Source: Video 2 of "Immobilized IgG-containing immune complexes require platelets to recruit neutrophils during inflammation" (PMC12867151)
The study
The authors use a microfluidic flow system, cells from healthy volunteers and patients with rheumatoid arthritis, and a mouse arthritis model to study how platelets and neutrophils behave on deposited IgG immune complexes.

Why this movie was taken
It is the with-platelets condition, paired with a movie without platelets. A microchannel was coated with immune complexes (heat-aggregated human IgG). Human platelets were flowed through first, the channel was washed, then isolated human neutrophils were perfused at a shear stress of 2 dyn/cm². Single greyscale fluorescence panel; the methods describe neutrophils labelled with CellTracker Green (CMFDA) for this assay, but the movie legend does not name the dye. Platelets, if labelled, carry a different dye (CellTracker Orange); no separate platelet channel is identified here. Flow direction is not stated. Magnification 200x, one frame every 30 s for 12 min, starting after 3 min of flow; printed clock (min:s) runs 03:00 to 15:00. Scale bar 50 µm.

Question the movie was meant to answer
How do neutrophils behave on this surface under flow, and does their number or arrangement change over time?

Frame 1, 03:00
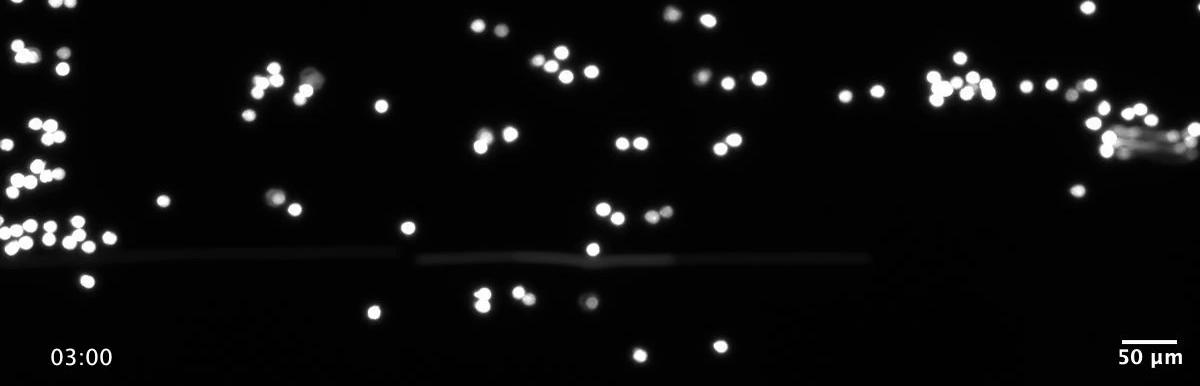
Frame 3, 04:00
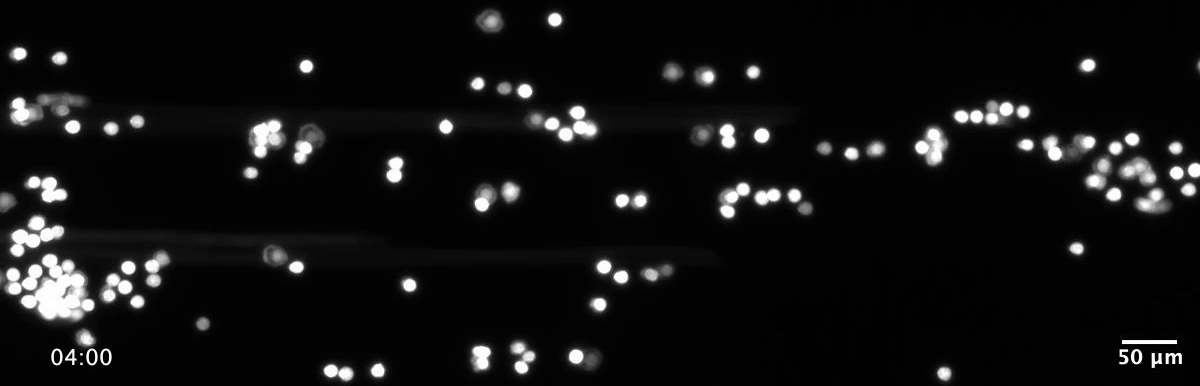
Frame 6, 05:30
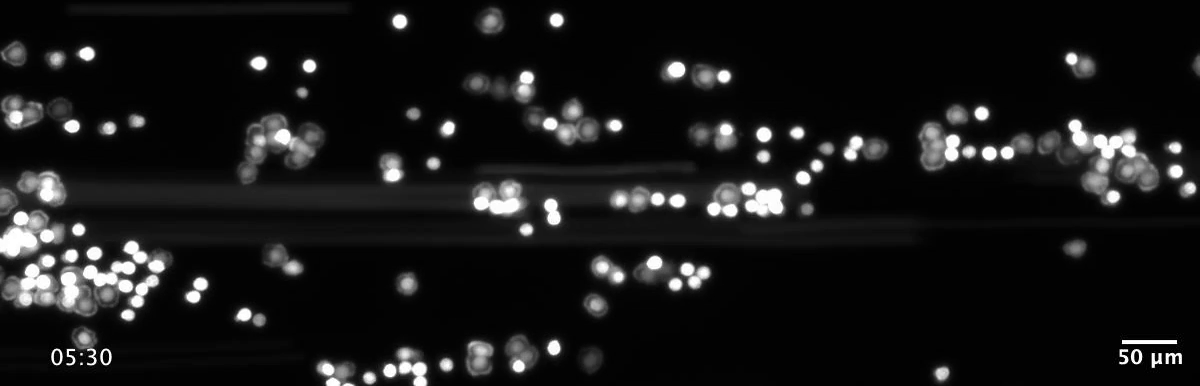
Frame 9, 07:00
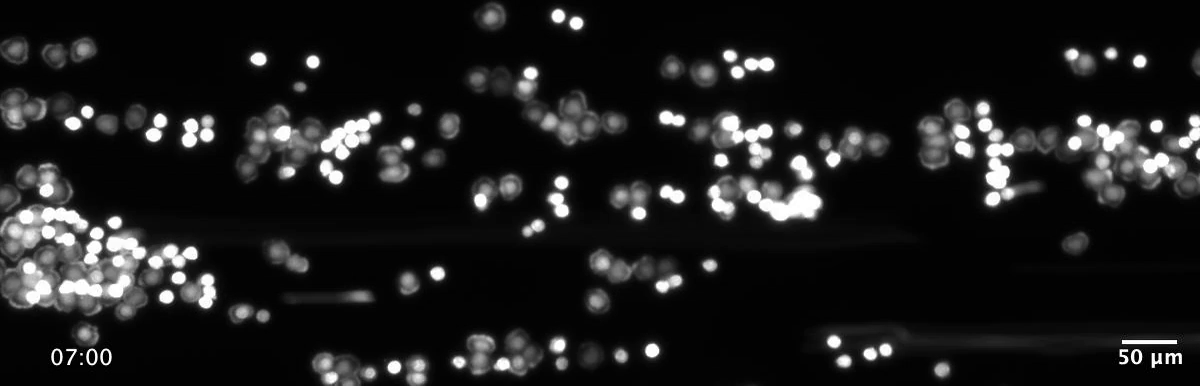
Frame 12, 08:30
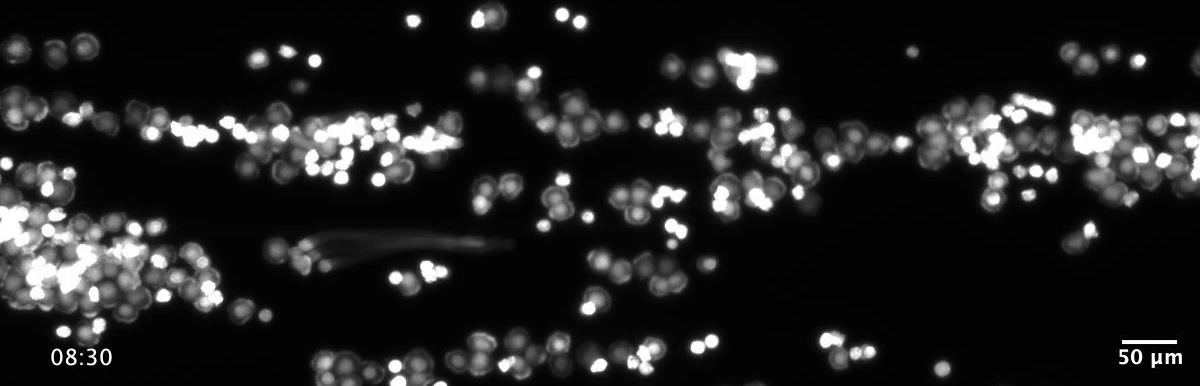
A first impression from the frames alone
The strand is already a dotted line before cells touch, suggesting a pre-existing track. Frames: at 03:00, well-separated cells on the right already lie in a row along the flow axis. After the view shift the same line becomes the dense right-hand strand, while a wide area below it stays almost empty to 15:00. Inference: alignment comes before contact between cells, so capture by held neighbours cannot be its only source. Platelets or complexes laid down in flow-aligned trails, or focused streams of incoming cells, could guide it, with held cells filling the gaps later.

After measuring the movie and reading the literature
Neutrophils already sit in rows before crowding
Three minutes into the flow in one film, neutrophils on the right already form a loose, partly clumped row along the flow that later fills in to a thick strand, but no platelet image of this field exists, so the film cannot tell an underlying track from cells caught next to earlier cells.

The question is whether neutrophils were already lined up on a hidden track before they could catch one another. The direct test, a platelet map of this field or a film from time zero, is not available.

A row is present at 03:00, but it is less tidy than described. In the right half, 13 of 33 units (single cells or touching groups) link into a band about 230 µm long, where random scatter gives about 3 units. It wanders, 16 of its 27 cells have a close neighbour, and 12 of 27 have moved or left 30 s later. Counting only cells that stay, 9 of 29 units span about 130 µm: unusual in number, not clearly in length. The band does become the strand (coverage 0.16 to 0.79) while the lane below stays under 1%.

The step from "separated" to "aligned without contact" is not secure. Recording starts after three minutes of flow, and Video 6 has one lasting cell that appears next to a held neutrophil and settles further along with a gap. But that is 1 of 3 lasting additions; two settled upstream out of an incoming clump. In the main movie 86 of 158 lasting arrivals land within a cell width or so of an earlier cell, far above random or same-row random places, with 93 to the right and 55 to the left. Downstream capture by a held neutrophil has been noted for tumour cells.

Neighbour capture is not shown to be enough. Simulations using measured landing offsets usually made shorter rows than seen, though the gap narrowed for lasting cells. Same-row excess also stretches both up and down the flow, as a banded surface would give.

The paper holds a hint: activated platelets on complexes after shear sit in short flow-aligned rows, some joined by fine threads. These are far shorter than the strand, and other panels show scattered platelets. Uneven supply looks less likely: 170 streaks in the no-platelet movie cross the channel fairly evenly, and streaks pass over places that stay bare, though their height is unknown. An empty patch gained two founders at 06:30 and grew, so new places can capture.

My reading: uneven founders on platelets, enlarged by neighbour capture (about 0.5); a platelet track (about 0.3) is possible but unseen. The human panels I opened plot area only; Figures 4-6 and later supplementary pages were not opened.

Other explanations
1. Flow-aligned platelet deposit as a track, about 0.3 as a main contributor. Untested in this field. For: Figure 2D shows P-selectin- and PS-positive platelets after IC and shear in short horizontal rows, some joined by fine threads; Figure 1C shows a platelet row; on average about 85% of adhered neutrophils touch platelets in Figure 1E, single values about 57 to 97%; capture models underproduce the row; same-row excess is seen up- and downstream. Against: those rows span tens of µm at most, against about 230 µm here; Figure 1E and the 2 dyn IC image in 1B show scattered platelets. An area empty at frames 2 and 6 gained two founders at 06:30 (100 and 117 px from any earlier cell) and grew to 0.20 coverage by frame 10 and 0.40 by frame 22 (0.35 at frame 25), so landing is not confined to early rows; a second late-used track could also explain it.

2. Focused streams of incoming cells, about 0.1. Against: 170 Video 1 streaks are spread fairly evenly over the seven upper 47-px bins (28, 22, 21, 15, 25, 21, 24), then fall off (13, 1, 0), probably at the channel edge; main-movie streaks cross places that stay bare, including y 239-274 at x 736-1200. Those streaks are broad and dim and may be above the surface, so near-wall supply is not measured; clumps do arrive in bursts in Video 6.

3. Uneven IgG coating or scratches, about 0.1; no image tests it.

4. Image artefact: largely excluded. The shift is a rigid frame move and cells match after registration; the early extent is inflated by transient, blurred cells.

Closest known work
PMC3281875 (opened, passages; nearest): says that moving tumour cells tended to be captured on the downstream side of a held neutrophil, and offers contact time and drag as reasons. Same: capture next to a held neutrophil with a downstream bias. Different: tumour cells, no platelets or immune complexes, no long rows. What is left as new is only the description of a banded early row and bare lane on platelet-bearing immune complexes, in one field.
PMC12867151 (source, opened): same assay; shows platelet need and contact, not spatial rows.
PMC6265255 (opened, passages): cell recruitment on IgG complexes under flow; the passages found do not describe rows.
Leukocyte strings from secondary tethering are familiar from general knowledge (a lead only); searches in checks returned no paper, by title and opening, describing this pattern on immune complexes.

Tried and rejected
The first streak detector picked up rows of held cells in the main movie and was discarded; a check masks the final cell area. Angular pair counts were weaker once the cross-stream profile was kept. The first capture model used only nearest-neighbour offsets and was replaced by a downstream-hop model, still crude: it ignores platelets, clumped arrivals and loss. The row is the longest in the field, chosen the same way in simulations. Many thresholds were tried and no p value is corrected. Matching at 30 s has an 8-9 px tolerance and counts small shifts as loss and arrival; only 158 of 287 new detections lasted one more frame. In Video 6, positions come from an automated finder checked by eye on key frames, and cell identity across 1 s steps is inferred. An earlier wording, that Video 6 cells generally slide past a held cell and settle beyond it, was narrowed to 1 of 3 lasting additions.

